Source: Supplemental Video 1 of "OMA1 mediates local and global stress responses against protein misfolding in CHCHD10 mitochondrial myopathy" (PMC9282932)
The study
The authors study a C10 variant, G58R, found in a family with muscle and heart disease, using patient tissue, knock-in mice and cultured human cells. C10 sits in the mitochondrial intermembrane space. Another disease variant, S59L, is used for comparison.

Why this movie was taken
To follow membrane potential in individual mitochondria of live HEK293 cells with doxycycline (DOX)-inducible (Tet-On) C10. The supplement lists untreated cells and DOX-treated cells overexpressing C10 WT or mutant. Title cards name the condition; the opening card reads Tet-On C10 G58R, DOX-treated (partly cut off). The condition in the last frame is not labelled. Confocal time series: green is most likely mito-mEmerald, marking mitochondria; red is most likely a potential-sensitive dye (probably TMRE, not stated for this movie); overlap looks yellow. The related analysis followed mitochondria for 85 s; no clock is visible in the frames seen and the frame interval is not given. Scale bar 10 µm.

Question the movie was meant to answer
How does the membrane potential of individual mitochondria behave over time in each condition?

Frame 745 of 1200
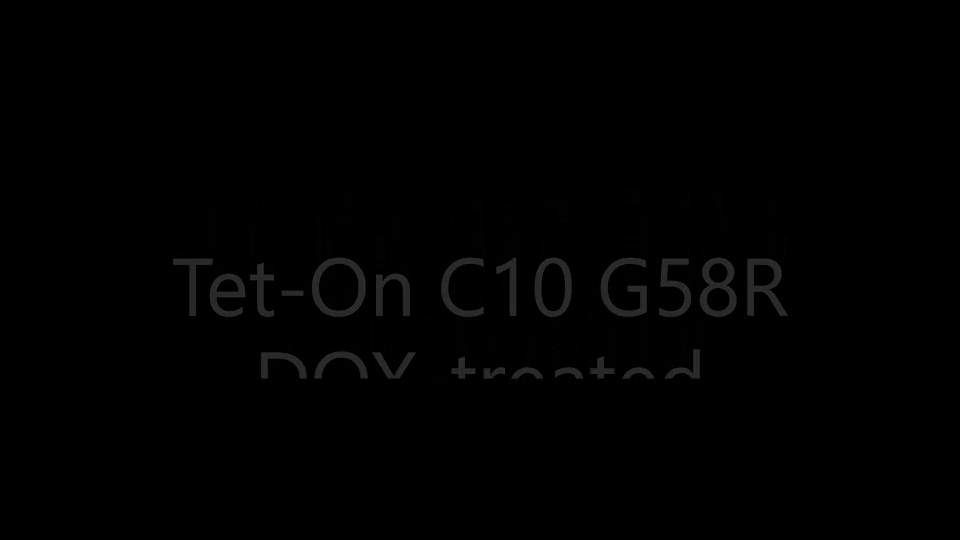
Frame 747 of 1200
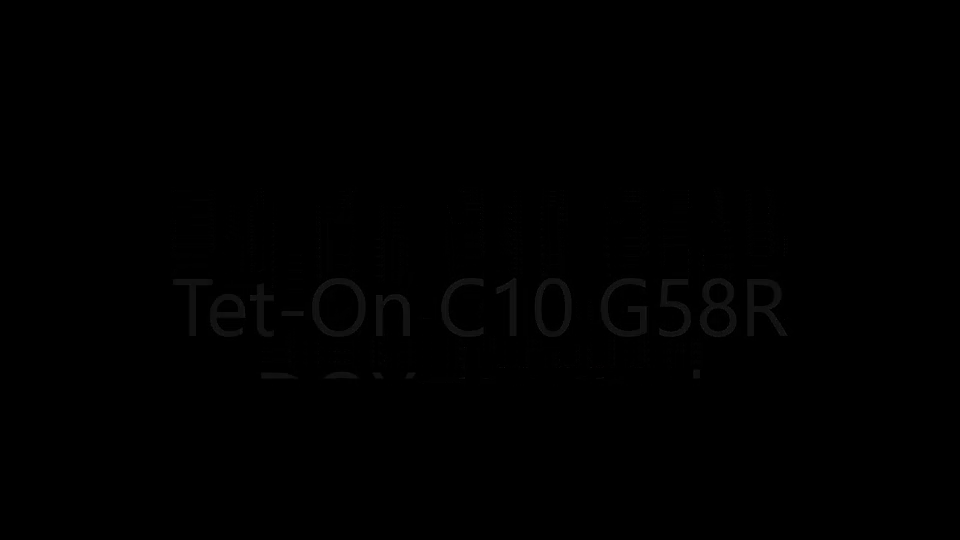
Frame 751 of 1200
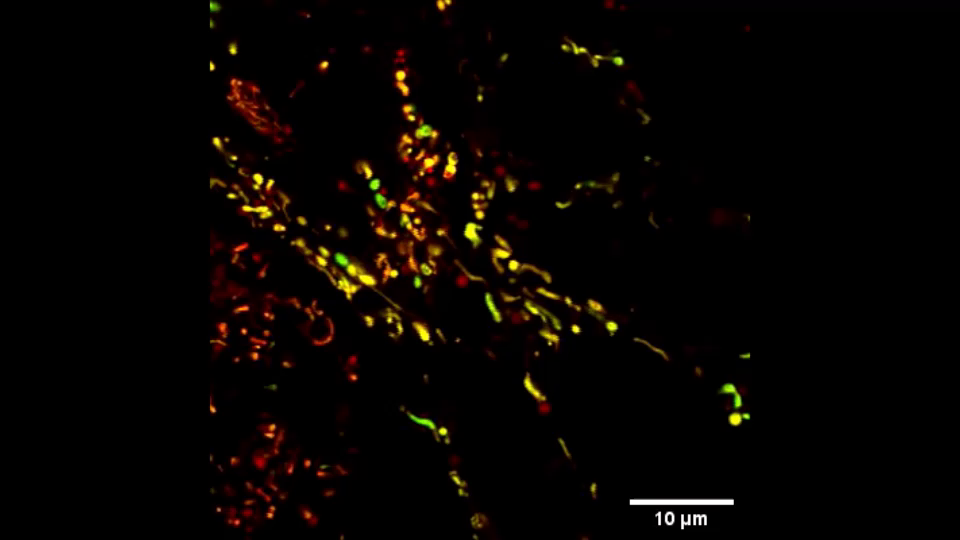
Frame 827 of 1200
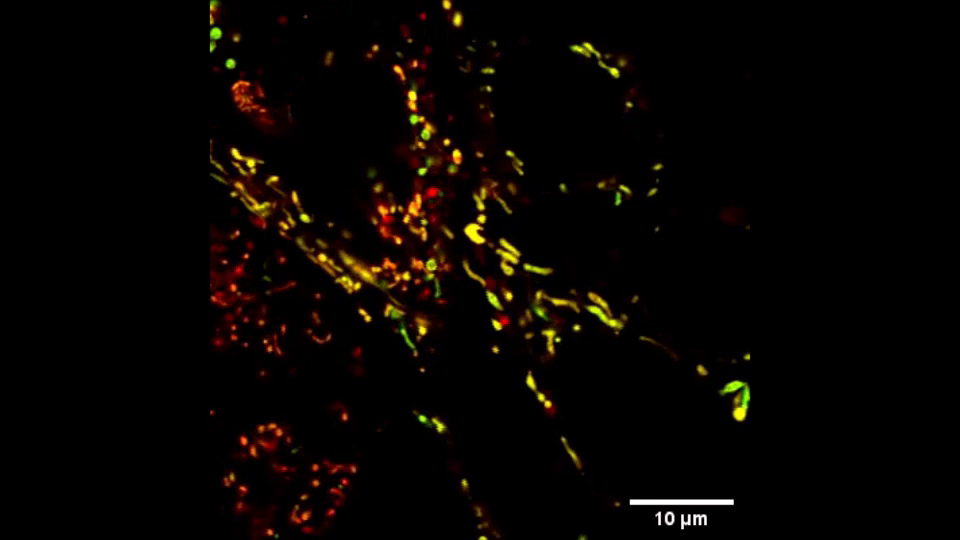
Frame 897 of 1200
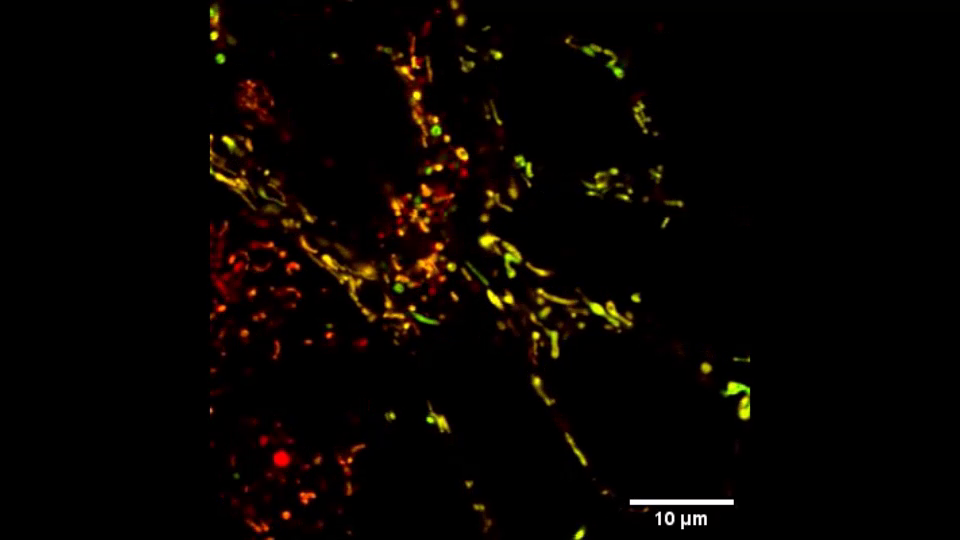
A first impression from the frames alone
Single G58R mitochondria lose and regain potential one at a time from the first view onward. Seen: in frame 751 several mEmerald-bright mitochondria hold little potential dye beside fully loaded neighbours. Across frames 775-897 the set of dye-poor organelles changes: some refill and new ones empty. The notes put sharp dye drops at about 20 per thousand tracked image steps, against 2-3 in the untreated and wild-type fields. Established: a permeant cationic dye leaves the matrix when the inner-membrane voltage falls. Inference: the mutant causes an intermittent leak confined to one organelle, because neighbours in the same cytosol stay loaded. A network-wide failure of respiration would be expected to lower all mitochondria together. One field per condition is the main limit.

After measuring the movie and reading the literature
Mutant mitochondria lose and regain voltage individually
In the one movie field of cells making the G58R disease form of CHCHD10, single mitochondria lose and regain their voltage dye (32 of 571 tracked pieces, against 0 of 552 untreated and 0 of 560 wild-type), which is the "mitochondrial flicker" that the source paper already reports.

The observation is real in the one G58R field shown. Mitochondria that stay bright in mEmerald lose their red dye one at a time and take it up again. The clearest is a nearly stationary ring that switches between yellow and green while thin mitochondria beside it stay orange. Its red/green ratio runs 1.07, 0.85, 0.99, 0.69, 0.70, 0.97, 1.12, 0.75, later reaches about 1.45 and dips again.

Each segment holds about 30 distinct images padded by held frames. Following green peaks between distinct images, red fell more than 1.5-fold in 44 of 2636 G58R steps, against 0 of 3611 untreated, 0 of 3577 wild-type and 3 of 4056 S59L steps. The G58R drops lie in 32 of 571 track fragments, and 24 of those recovered before the fragment ended. Green did not change on average at the drops, which argues against organelles leaving focus, though it fell more than 10% in 9 of 44, and in all 3 S59L events.

Some measurements temper this. Control fields are redder and nearer saturation; matching intensity roughly halves the G58R rate, to 8.9 per thousand against 0, 0 and 1.5. Drops of only 20% occur in every field, so just the large ones are specific. Ten of 44 events had a co-dropping neighbour within about 4 um, although neighbours on the whole did not change. Dye-poor mitochondria were present in the first image and drops did not increase with time, so accumulating light damage is not the main driver; light can provoke such flicker elsewhere and was not tested here.

Loss and recovery of potential in single organelles is thus well supported, given established TMRE behaviour. An intermittent leak is untested: nothing separates a transient pore or leak from failing pumps in isolated fragments. Lower oxygen use and fewer complex I and IV subunits show that pumping is also impaired, and whole-cell TMRE is lowered too, so local events and a cell-wide deficit coexist.

It is not new. The source paper states that G58R, but not wild-type or S59L, makes potential unstable in individual mitochondria, calls this flicker, and cites this movie. Figure 6G marks an event, 6H compares 60 mitochondria per condition from three replicates, 6I plots traces; Supplemental Figures 7 and 8 add no flicker data. Transient depolarization of single mitochondria is also well known. The finding is confirmed and already published; the mechanism stays open.

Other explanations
Focus or movement artefact as sole cause (about 4%): against, mean green change about 0 at 44 drops and a nearly stationary ring cycling. For, green fell over 10% at 9 of 44, and there is no z-stack.
Red saturation or brighter TMRE hiding dips in controls (about 5% as full cause): for, about a third of control links have red >240 against 8% in G58R, and matching halves the rate. Against, matched rates are still 8.9 vs 0, 0, 1.5 per 1000.
Light-induced flicker (about 25% as contributor, mutant mitochondria being more sensitive): known for TMRM in myotubes and reduced by cyclosporin A. Against as sole cause, no flicker in control fields, and drops do not rise with time. Untested: no dark or low-light series; the methods passage gives no laser power.
Failing proton pumps in electrically isolated fragments rather than a leak (about 40%): for, less respiration and fewer subunits; against as sole cause, fast large loss and refill of single organelles. Not separable here.
Single-field or cell-state effect (about 5%): one field per condition here; the paper's 3 replicates argue against.

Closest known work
PMC9282932 (source, opened): same finding, cells and movie. Left as new: only an automated count and intensity-matched comparison.
PMC4244163 (opened in part): reversible depolarization flicker in myotubes, light-induced, reduced by cyclosporin A; same behaviour, other cell and trigger.
PMC8278022 (opened in part): spontaneous unsynchronized TMRE depolarizations of individual isolated mitochondria; same behaviour, no CHCHD10.
PMC8850591 (not opened; search opening only): CHCHD2/CHCHD10 suppress OMA1; no flicker mentioned there.

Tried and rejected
An exhaustive tracking script returned no output, replaced in a check. Tested and rejected as sole causes: focal loss, red saturation, progressive light damage, synchronous whole-network change. Held video frames were removed. Not run because impossible on this file: z-stacks, replicate fields, drug tests, matched-light controls.

